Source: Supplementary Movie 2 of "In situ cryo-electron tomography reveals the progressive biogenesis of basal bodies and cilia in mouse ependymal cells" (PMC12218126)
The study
The authors culture ependymal cells from newborn mouse brain, induce them to become multiciliated by removing serum, and use cryo-electron tomography to study how basal bodies and motile cilia are built. They also film living cells by fluorescence microscopy.

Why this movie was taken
It is one of a set on living cells whose cilia differ in length and age (day-3 short, medium and long; day 10). This one is day 3 after serum removal, short cilia (the paper's "short" class is 0-5.37 µm). Wild-type cells, no knockdown. Single greyscale panel: SiR-tubulin, a live dye that labels microtubules, including those of cilia and basal bodies; the frames carry no label saying which bright spots are which. Spinning-disk confocal, 60x oil objective, 37 °C, 60 ms between images; 50 frames, so about 3 s if every image is kept. No clock is printed. Scale bar 5 µm.

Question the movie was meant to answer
Do short cilia on day-3 cells move, and if so, in what pattern, in which directions and how fast?

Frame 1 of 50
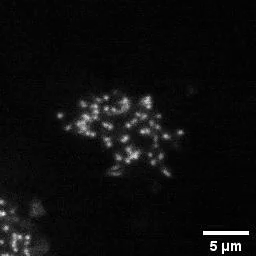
This ependymal cell is building its apical field of motile cilia. In such cells, basal bodies dock beneath the apical membrane and each templates an axoneme, usually nine doublet microtubules around a central pair. Dynein arms slide neighbouring doublets, and the axoneme's linkages convert sliding into bending. Mature cilia beat together in a shared direction to drive cerebrospinal fluid, and that alignment is refined after beating begins. The experiment asks whether cilia still in the short class already move and, if so, whether their motion has a pattern, direction and speed.

Here, several dozen SiR-tubulin-rich puncta occupy a patch about 14 by 9 µm, so the cell has already produced many ciliary microtubule structures. They are unevenly spaced, some crowded into clumps and others isolated, with no obvious rows. Most are compact, as expected for basal bodies or for upright short cilia seen end-on; the dye cannot separate these. A few at the patch margin are drawn out to 1–2 µm, probably cilia leaning into the focal plane. A neighbouring cell carries similar puncta beside faint, diffuse patches, which could be out-of-focus or moving cilia. One frame cannot show beating, so displacement of these structures between frames is the test.

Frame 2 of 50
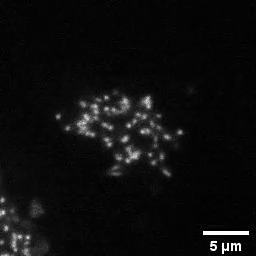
A few microtubule structures have shifted while most of the array has held still, so the apical patch as a whole has not drifted. The isolated punctum at one end of the patch moves outward by about 0.2–0.3 µm, while the one beside it shifts by less than half as much. Near the opposite end, one punctum steps slightly outward while its outer neighbour barely moves. A punctum in the adjacent cell also moves by about 0.3 µm.

If the frames are 60 ms apart, the largest steps amount to roughly 4 µm/s, and the movers do not share one direction. Dynein-driven bending of individual short cilia, seen nearly end-on, could produce this, with the still puncta being anchored basal bodies or quiet cilia. Passive swaying, or rocking of a loosely held basal body, would look the same over one interval. The elongated structures at the margin have hardly changed, so no stroke is evident there. Repeated back-and-forth returns would be needed to call this beating.

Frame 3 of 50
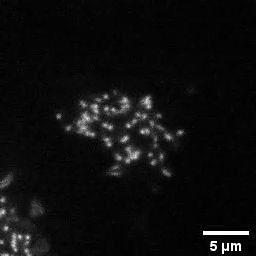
A cilium near the neighbouring cell has probably swung into view within one interval: a curved, SiR-tubulin-labelled structure, about 2 µm of it visible, now lies where the previous frame showed only a faint glow. Microtubules would not normally assemble to that length in 60 ms, so an existing axoneme has more likely moved into the focal plane or across the field edge. If its tip travelled the visible length, it moved at roughly 30 µm/s, a speed that favours dynein-driven bending. Its base is out of view, so its full length, its cell of origin and stroke direction are unknown, and flow could also have carried it in.

The central cell probably shows a short cilium tilting. At the end away from the isolated punctum, the punctum just inside the outermost one steps outward again by about 0.15 µm. About 1.5 µm further in, a dimmer punctum is drawn out into a streak about 1 µm long, extending in the same direction, as a short axoneme leaning into the focal plane would be. Several puncta along the far rim also shift outward together by about 0.1 µm. The isolated punctum and its companion move back by no more than about 0.1 µm, and most of the interior array holds position.

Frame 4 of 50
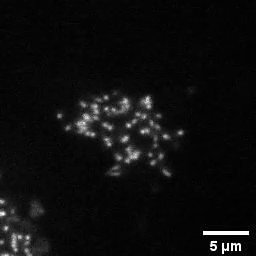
The neighbouring cell's curved cilium has probably swung out of view again: about 2 µm of axoneme was visible in one frame, and only a trace remains at the field edge. Depolymerisation would be far too slow to explain a loss within about 60 ms. Appearing and vanishing within two intervals suits a fast, dynein-driven stroke, but a cilium or fragment carried past by flow could do the same; reappearance in the same place would favour beating. Two puncta nearby shift together by nearly 0.2 µm, and one looks brighter and more drawn out, perhaps a short cilium tilting.

In the central cell, the short streak draws back to a compact spot, and the punctum just inside the outermost one moves inward by about 0.3 µm in the same interval while its outer neighbour barely shifts. Two neighbouring structures reversing together look like short cilia swinging one way and back. The far-rim puncta also return inward by about 0.1 µm, and the isolated punctum at the opposite end has recovered much of its first excursion. These reversals are the first hint of oscillation, though passive rocking remains possible. Most of the interior array still holds position.

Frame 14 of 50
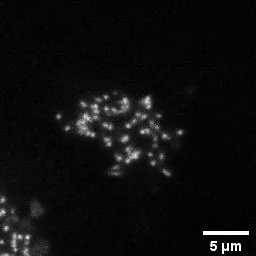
Cilia on both cells are now most simply explained as beating, because their movements repeat around fixed positions. The neighbouring cell's long axoneme comes back three times at the site where it appeared earlier, every three or so images. On its latest visit it stays for two images while its tip sweeps about 0.5 µm and leans over, then is gone. A cilium tethered at its base would do this; a fragment carried by flow would not normally return. Two puncta beside it move together by about 0.2 µm and return.

The central cell's movers fall into three local groups, each moving nearly in step within itself. The isolated punctum and its companion rock together by 0.15–0.2 µm. At the opposite end, the punctum just inside the outermost one swings by 0.2–0.4 µm, and the nearby short cilium lengthens and shortens with it. A chain of puncta, running about 5 µm from the clump near the isolated pair along the far rim, shifts by 0.15–0.25 µm roughly across the direction in which the two end groups move. The groups do not share a phase and most of the array stays in place, so coordination is local rather than cell-wide. Cycles of 120–180 ms suggest 6–8 Hz at the streaked end, though 60 ms sampling could disguise a faster beat.

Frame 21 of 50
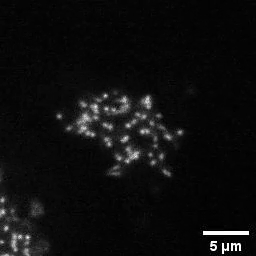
The same groups keep beating about fixed positions, with no sign over this roughly 0.4 s that more cilia have been recruited or that the groups have fallen into step. At one end of the central cell, the punctum just inside the outermost one swings inward for two images and back out, twice, a cycle of about 180 ms; the short cilium beside it draws in and lengthens again with it. The isolated pair at the opposite end swings toward the patch by 0.1–0.2 µm while that punctum is still inward, so the two ends remain out of phase. The chain along the far rim also moves out and back twice, but takes about 240 ms per cycle, so it is running to a different apparent rhythm. Most interior puncta have kept their places, ruling out tissue drift.

The neighbouring cell's axoneme returns twice to its earlier site, for two images and then for one, with about 2 µm of shaft in view. This further strengthens the case for a tethered, beating cilium over passing debris. Neighbouring cilia that keep step while distant groups do not would be expected if coupling is still short-ranged, through the fluid or the cell cortex, though coupling itself cannot be tested here.

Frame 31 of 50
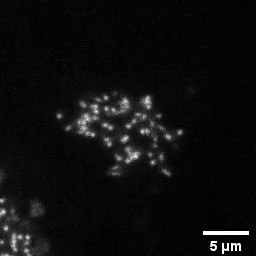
The cells keep the same mixed state for another 0.6 s or so: a few local groups of cilia beat while most microtubule structures hold station. In the neighbouring cell, the tethered axoneme returns three times, showing about 2 µm of shaft with a similar lean when fully in view. This suggests a repeated bending path, probably set by a fixed base and the axoneme's own mechanics.

In the central cell, the punctum just inside the outermost one first swings by about 0.4 µm in alternate images, with its streaked neighbour lengthening each time it moves outward. That is an apparent cycle of about 120 ms, or 8 Hz, the shortest that 60 ms sampling can resolve. Its swings then shrink to 0.1–0.2 µm. The isolated pair also moves by only about 0.1 µm for most of this time, so the beat may vary in amplitude or be caught at similar phases. The far-rim chain moves in and out together about three times by 0.1–0.2 µm, which favours oscillation over lasting basal-body displacement. No stroke direction is shared by the whole cell: the chain still moves nearly crosswise to the two end groups.

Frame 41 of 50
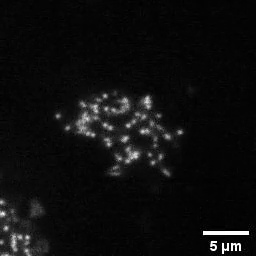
The cells sustain the same patchy motility, but the short cilia at one end of the central cell appear to pause. The punctum just inside the outermost one stays toward its outward side for six successive images, about 0.3 s, while the streaked cilium beside it remains partly extended; both then draw inward once and swing back out. The axoneme's motor cycle could have stalled, or the beat could briefly have matched the sampling and looked frozen. Rat ependymal cilia beat at about 36 Hz at 37 °C in slices [PMC3555703], so all the apparent rates here may be aliased.

The other groups do not pause with it. The isolated punctum and its companion swing by 0.15–0.25 µm in successive images toward the end of this interval, an apparent cycle of about 120 ms. The chain along the far rim continues to move in and out together, with excursions of 0.1–0.2 µm. The groups therefore still lack a shared rhythm.

The neighbouring cell's axoneme again returns three times, each time with about 2 µm of shaft in view, and then vanishes. Most other puncta hold their places.

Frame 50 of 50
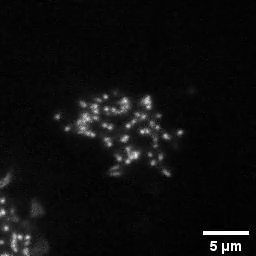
Short-cilia beating continues to the end of the movie in the same few places. The neighbouring cell's axoneme gives the clearest last cycles: it returns three times with a similar lean when fully in view, the last after two images out of view, an apparent period of about 200 ms (5 Hz) that 60 ms sampling may still alias.

In the central cell, the punctum just inside the outermost one resumes swings of 0.2–0.4 µm, and the short cilium beside it lengthens and shortens in step. It is outward on one of the axoneme's visits and inward on the last two, so the two cells are not visibly locked together. The isolated punctum holds nearly still for five images and then jumps outward by about 0.2 µm, while the far-rim chain keeps moving in and out, so the groups still lack a common rhythm. Most structures remain in place. Axonemal bending therefore probably begins in individual cilia or small local groups, before a cell-wide stroke direction exists, although anchored basal bodies, seen end-on, could hide more motile tips.

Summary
These ependymal cells are at an early stage of ciliary motility: a few small groups of cilia appear to beat within a mostly quiet array. Basal bodies anchor each axoneme, and dynein-driven doublet sliding, converted into bending, moves the shaft about that anchor. Over about 3 s at 60 ms per image, the central cell's SiR-tubulin patch keeps its layout, so tissue drift does not explain the local movements. About 14 of its 47 resolved puncta move clearly more than the rest. They form three groups, each largely in step within itself: the isolated pair at one end, an inner punctum and a short cilium at the other, and a chain about 5 µm long reaching along the far rim. The short cilium repeatedly changes from a compact spot to a streak about 1 µm long. No recruitment of further movers is evident.

The neighbouring cell's longer axoneme first swings into view at about 0.12 s (frame 3). It then recurs at one site about every 200 ms, 14 cycles by frame 50, as expected of a tethered beating cilium rather than drifting debris. The still puncta could be anchored basal bodies or inactive cilia; the dye cannot distinguish them, and beating tips may lie outside focus. In the same study's medium-length day-3 cell, filmed at the same interval, brightness varied by more than a quarter over about four-fifths of the labelled area, against about 3% here. This fits motility spreading as cilia lengthen, though focal height may also differ between single cells.

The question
Partly answered. Some presumed short cilia do move, back and forth about fixed positions, by about 0.15–0.4 µm. The two end groups move roughly along the patch's long axis, while the rim chain moves nearly crosswise, so there is no cell-wide beat axis. An effective-stroke direction cannot be assigned.

Apparent rates differ: about 6.6 Hz at the streaked end and broadly 4–5 Hz along the rim, with no single steady rate for the isolated pair. The neighbouring axoneme repeats at about 5 Hz. At 60 ms sampling, a true rate near 12 Hz would look the same as 5 Hz, and 10 Hz the same as 6.6 Hz. The axoneme's base is outside the field, so it may not be short. Apparent speeds of up to 4–7 µm/s for puncta and about 30 µm/s for the axoneme tip are rough estimates from single intervals.

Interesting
1. Neighbouring movers keep step while distant groups do not. Short-range coupling through fluid or the cortex could do this, or one beating cilium could rock nearby basal bodies. I am confident of the local synchrony, but not of its cause. Imaging at 200 frames per second or more with separate basal-body and axoneme markers would distinguish these; dynein inhibition would test dependence on beating.

2. Two puncta beside the neighbouring axoneme move almost identically, but at about 4.6 Hz against its 5 Hz, slipping by about one cycle over the movie. They are therefore unlikely to be simply dragged by that axoneme and may be short cilia with their own beat. The central groups show no lasting phase lock with it either, although 3 s of coarse sampling is a weak test. Faster recordings in media of different viscosity would test coupling.

3. Paired streaks at the central patch margin and stationary diffuse patches in the neighbouring cell persist. They could be cilia blurred by motion within each exposure, hiding additional beaters, or simply adjacent or defocused structures. Confidence is low; shorter exposures and fast focal stacks would decide.

